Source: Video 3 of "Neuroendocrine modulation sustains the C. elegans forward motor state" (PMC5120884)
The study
The authors study a single neuron, RID, in the nematode C. elegans. They test whether this neuron, and neuropeptides it may make, affect how freely moving worms crawl, using laser ablation, mutants, calcium imaging and optogenetics.

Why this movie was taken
It is the wild-type (N2) reference for the spontaneous movement assay, to be compared with similar movies of unc-39 and flp-14 mutants. One fourth-stage larva (L4) is on an NGM agar plate with a thin layer of OP50 bacteria as food. There is a single panel, without fluorescent marker or stimulus; the worm appears dark on a bright background. The head is at the top at the start. According to the methods, worms were tracked with a motorized stage, so position in the frame may not show distance travelled; recordings were 3 min at 10 frames per second after 5 min of habituation. Whether this file is a whole recording or an excerpt, its playback speed and its scale are not stated. The file has 600 frames.

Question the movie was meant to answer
How does an untreated wild-type larva move on thin food: in which direction, how continuously, and with what changes of direction or speed?

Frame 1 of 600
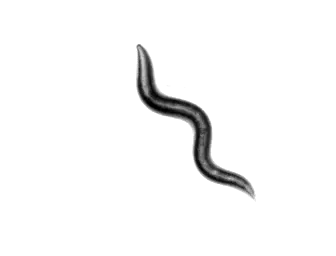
The system is the crawling motor circuit of an L4 larva. In *C. elegans* generally, the worm lies on its side, so dorsal and ventral body-wall muscles bend it in the plane of the agar. Cholinergic motor neurons excite muscle on one side while GABAergic D neurons relax the opposite side. B-type motor neurons, with AVB and PVC interneurons, support forward waves travelling head to tail; A-type neurons, with AVA, AVD and AVE, support backward waves. Proprioceptive coupling helps each segment follow its neighbour, and the agar's sideways resistance turns the wave into thrust. RID, a single neuron in the head with an axon along the dorsal cord, may adjust this circuit by releasing neuropeptides. Here RID is intact, so this wild-type worm sets the baseline for how long forward runs last and how often they slow or reverse.

The larva now holds an organised crawling posture: about four bends alternate in side from the neck to the tapering tail, so dorsal and ventral muscles are probably shortened in turn along its length. No segment is limp, coiled or kinked. A still posture fits forward crawling, backward crawling or a pause equally well; only the direction in which these bends travel will tell us.

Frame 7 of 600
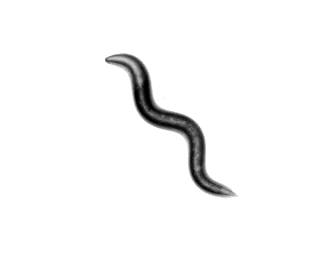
The larva is crawling forward: its motor circuit sends bends from head to tail, settling the direction left open by the first posture. The head starts a new bend at its tip and deepens it steadily, while the first bend behind it, which began near the border between the paler pharyngeal region and the darker intestine, now lies behind that border. The last bend runs off the tail, which straightens and then follows the bend ahead of it. These shifts relative to the worm's own anatomy show direction even though the stage moves.

Head motor neurons and muscles probably set up each new bend, and B-type motor neurons, supported by AVB, pass it back through proprioceptive coupling. The bends stay nearly fixed beside faint marks on the agar as the body slides through them, suggesting good grip with little slip. The wave neither stalls nor reverses, but this stretch is too short to show how long forward runs last or whether RID supports this one.

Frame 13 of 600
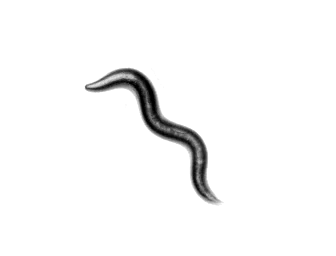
The head circuit switches sides while the forward wave continues down the body. The head first deepens its existing bend, then its tip swings back and begins to curve the opposite way. The first bend is not cancelled: its peak moves back through the pharyngeal region toward the front of the intestine. A pale spot in the posterior body also draws closer to the bend ahead of it, so the wave is still passing backward along the tissue there, and the last bend keeps running out through the tail.

The turnaround probably reflects alternating activity in head motor neurons such as SMD and RMD, with stretch feedback helping to end one bend and start the other. B-type motor neurons would then pass the older bend on, independently of the new command at the tip. This is the ordinary renewal of forward crawling: the head reverses its bending side, but the worm does not reverse its direction of travel.

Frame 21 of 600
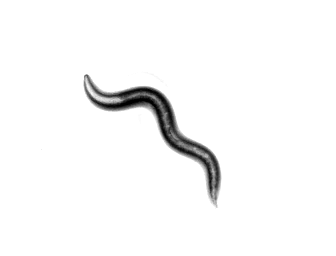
The larva completes the head's switch and carries the forward wave on, so the turnaround was one half-cycle of crawling. The tip's new curve becomes a full bend through the pharyngeal region, while the older, opposite bend has passed back to the front of the intestine. At the rear, the hook in the tail flattens as its bend runs out, so the number of bends along the body stays about the same.

The nose straightens briefly, then curls sharply, while the trunk advances steadily. This fits head motor neurons and muscles adding quick movements to the slower undulation, perhaps foraging-like, with B-type motor neurons still passing trunk bends back. The trunk slides forward by about 12 percent of body length while the bends travel about 13 percent back along it, so grip is good and nearly all of the wave becomes progress. No pause or reversal interrupts this forward run.

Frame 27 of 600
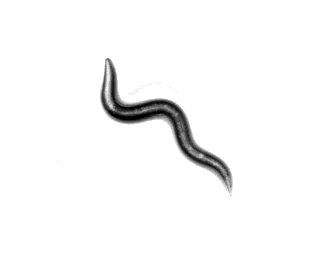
The larva keeps crawling forward while its head circuit ends one bend and begins to unwind it. The head bend first deepens, curling the nose further toward the trunk, then the nose swings back quickly and the pharyngeal region nearly straightens. The bend itself persists, and its peak has moved from the pharyngeal region to the front of the intestine. This repeats the earlier turnaround on the opposite side, as expected if head motor neurons alternate and B-type motor neurons hand each bend to the tissue behind.

Against marks on the agar, the nose and tail both advance by roughly a tenth of a body length, while the trunk bends drift backward only slightly. Most of the muscle work therefore becomes forward thrust, with minor slip. The pale posterior spot moves into the bend ahead of it, and the last bend shortens toward the tail tip. The deep neck bend could steer the worm toward that side, but the next opposite head bend must show whether it does.

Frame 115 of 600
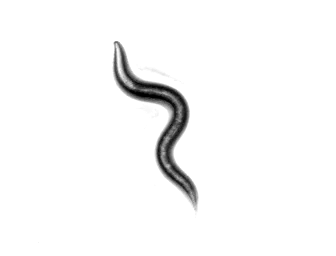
The larva keeps crawling forward for just over a body length, with no stall or reversal, and now makes its first clear turn. After another deep bend on the side of the earlier neck bend, the head does not switch at once: the nose straightens, then curls again to that same side (around frames 54-62) before the opposite bend starts. That long bend passes down the trunk as the deepest in the body, and over the next cycle the axis turns about 20 degrees toward its side. After the earlier single deep bend the axis had, if anything, drifted slightly the other way, so depth at one moment is a poor guide; holding or repeating a bend on one side seems to matter more. Head motor neurons such as SMD and SMB may prolong one side's contraction; in other work, worms without SMD circle ventrally (PMC6010301).

B-type motor neurons probably keep handing the rhythm to the tail: posterior tissue around the pale spot bends one way, then the other, about every 30 frames. Bends build more slowly than they unwind, most obviously in the head, and the body slides along nearly the track its head laid down, so grip remains good.

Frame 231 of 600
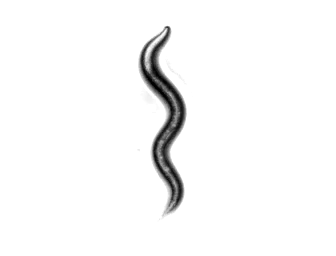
The larva crawls forward through the whole stretch, about one and a half body lengths, and its course keeps bending gently toward the same side as before. At matching phases the long axis rotates by a further 25 degrees or so, mostly over two cycles between about frames 150 and 205, and then holds steady. The earlier turn therefore continued in small steps, as expected if head and neck muscles bias several successive bends, with no sharp turn or reversal to reorient the worm.

The rhythm is slowest early in this stretch, at about 33 frames per cycle near frame 135, then picks up to about 26. Even at its slowest the wave never stops, so this is a change of pace within a forward run. What set it is not visible; descending drive from AVB, neuromodulators including RID's peptides, or local differences in the food could all contribute.

In the last cycle the head bends to one side and then the other, and each bend passes through the pharyngeal region into the intestinal region and toward the tail, as expected if B-type motor neurons relay the rhythm evenly. The worm advances about a third of its body length past a small speck while a mid-body bend stays beside it, so there is little slip.

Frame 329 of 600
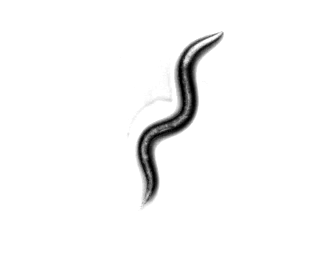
The larva turns again while still crawling forward, and here the steering spans two cycles. The axis first drifts about 10 degrees the opposite way, then rotates by roughly 35 degrees back toward the original turning side. This rotation is already under way when the head makes its most striking move, a swing almost at right angles to the trunk. That deep bend passes through the anterior intestine to the posterior half and the tissue behind follows the new path, carrying the turn on; during that cycle the axis rotates nearly 20 degrees. The head answers with an opposite nose curl that is just as deep, then starts again toward the first side.

One deep head bend therefore contributes but did not start this turn. Head and neck motor neurons, perhaps including SMD and SMB, probably bias bend depth or duration over successive cycles, and B-type motor neurons carry the bias back. Whether the larger side is dorsal or ventral cannot be told.

The motor circuit also speeds up: cycles shorten from about 26 to 23 frames and the body slides faster than at any earlier time. Its rhythm is being driven harder without a change in direction. No reversal, pause or tight omega-like turn occurs.

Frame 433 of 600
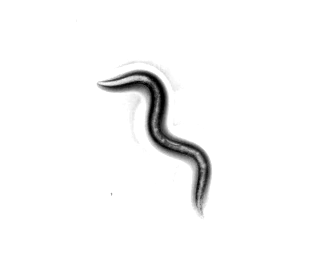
The larva makes its largest turn without breaking its forward run. Starting soon after the last stop, the long axis swings about 45 degrees away from the previous turning side within two cycles, by about frame 373, and drifts further, to 50 to 60 degrees in all. In the main part of the turn, the head bends much further toward the new side than toward the old one; each larger bend then travels down the body, which follows its head around a wide curve. There is no reversal, pause or omega-like coil, so this is gradual steering by head and neck, probably through motor neurons such as SMD and SMB, relayed by B-type motor neurons.

The rhythm is quickest during and just after the turn, 19 to 22 frames per cycle, with somewhat shallower trunk bends, then relaxes to about 27. The circuit can therefore change tempo and course together while keeping the wave intact.

In the last cycle the head curls deeply to one side and then the other, almost equally, and the axis rotates only about 5 degrees. A deep head bend alone need not redirect the worm; making one side's bends larger probably does. The worm advances about a third of its body length past a speck, with little slip.

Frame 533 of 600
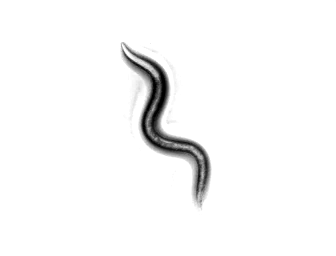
The larva's motor circuit still produces sustained forward crawling, carrying the worm about one and a half body lengths since the last stop, and its course corrects partway back. After one very deep head bend toward the old turning side, answered by a much shallower one, the axis rotates about 15 to 25 degrees toward the deep side over two to three cycles, then recovers some of this and ends only about 13 degrees from the last stop. The large turn was not the start of continuous circling. Deep, unequal bends again precede a turn, as expected if head and neck motor neurons steer through side-to-side imbalance.

In the last cycle, the head leaves its deep bend with a fast swing, lingers on the opposite side as that bend builds through the neck, then returns. The original bend meanwhile passes from the anterior intestine into the posterior body, and its successor reaches mid-body. B-type motor neurons probably still relay the rhythm, now about 25 frames per cycle, while head motor neurons renew it. Opposite head bends are similar in size over this cycle and the axis returns to its starting angle.

The worm slides by about a third of its body length in that cycle, so grip remains good. No pause or reversal occurs in any of these cycles.

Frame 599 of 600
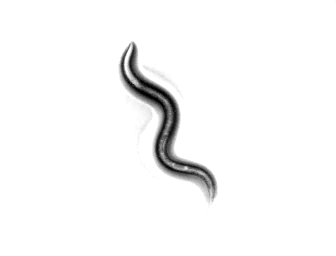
The larva ends the movie as it began, with its motor circuit driving forward crawling. The head releases a sharp curl in a fast swing, while that bend passes from the neck and anterior intestine into the posterior body. An opposite bend forms behind the head and follows it, before the nose begins curling back toward the first side. B-type motor neurons probably carry each bend through the trunk while head motor neurons start the next. Early in the new bend, the nose briefly flicks outward and straightens again without disturbing the trunk wave, supporting semi-independent head control. The head then holds this side longer than usual, and the last complete cycle lengthens to about 32 frames, so the rhythm has slowed to nearly its pace early in the movie.

The course is within about 5 degrees of the last stop at a matching phase, so the worm is now crawling nearly straight. It slides by roughly 30 percent of its body length in the final 24 frames, with little slip.

The forward run has lasted the whole recording: the worm has moved about eight body lengths without one backward wave or pause. How much longer it would last is unknown, and intact RID's contribution requires comparison with worms lacking it.

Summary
The larva crawls forward by sending dorsoventral bends from head to tail. Head motor neurons and muscles probably start each bend, B-type motor neurons with proprioceptive coupling probably relay it, and the agar's sideways resistance converts it into thrust. The first posture left direction open (frame 1); by frame 7 bends were passing tailward. The head switched sides near frame 13 and again by frame 27, giving a first cycle of roughly 28 frames. The same wave then ran to frame 599 without interruption, some 23 cycles, and carried the worm about eight body lengths over the agar, with less than about 10 percent slip. Tempo varied: about 30 to 33 frames per cycle between frames 40 and 140, 19 to 23 frames between 300 and 405, and 32 in the last complete cycle. Heading wandered smoothly: about 45 degrees to one side in steps between frames 55 and 205, 35 degrees more to that side between 280 and 329, about 45 degrees back between 329 and 373 (50 to 60 in all), then a smaller correction and a nearly straight course. Neuronal roles are inferred, since no activity was recorded.

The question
This wild-type larva moves forward throughout, with gradual changes of course and pace and no pause, reversal or omega-like turn. Body curvature in every frame shows bends travelling only tailward, and the body's speed along its own track varied about twofold, from about 1.1 to 2.4 percent of body length per frame, but never fell near zero. The same curvature analysis does show repeated backward waves in the paper's unc-39 and flp-14 example movies, so reversals would have been detected. The answer is clear for direction and continuity within this recording. Absolute speed is not known, because scale and playback rate are unstated, and tempo changes assume evenly spaced frames. One intact worm, and one example of each mutant, cannot show what RID contributes.

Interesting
1. Bends build more slowly than they unwind: in the head about 7 frames against 5, in the trunk about 7 against 6. It is therefore not special to the head, although the head adds nose flicks and repeated strokes (frames 54-62, 580-585). Similar asymmetry in other worms is explained by a relaxation oscillator in which stretch feedback switches the active muscle side (PMC8560089). I am confident of the pattern but not of its cause here. Briefly silencing head muscles or SMD at different phases would test it.

2. Turns follow unequal left and right neck bends rather than depth alone: across cycles, imbalance in neck curvature tracked the following turn (correlation about 0.7, overlapping cycles), and the largest turn came with head bends of about 99 against 60 degrees. Part of this is geometry, since the trunk follows the head's path, so it shows where steering arises and not which neurons command it. Stimulating SMB or SMD on one side would test that.

3. The rhythm quickens before and through the largest turn (from about 26 to 19-22 frames per cycle) and relaxes afterward, with no break in the wave. Tempo and heading may share a common drive, or their coincidence may be chance, since other turns came at slow tempo. I am confident of the change in tempo and unsure of the link. Recording AVB or RID calcium through such episodes, and comparing RID-ablated worms, would test whether RID helps the worm accelerate without stopping.

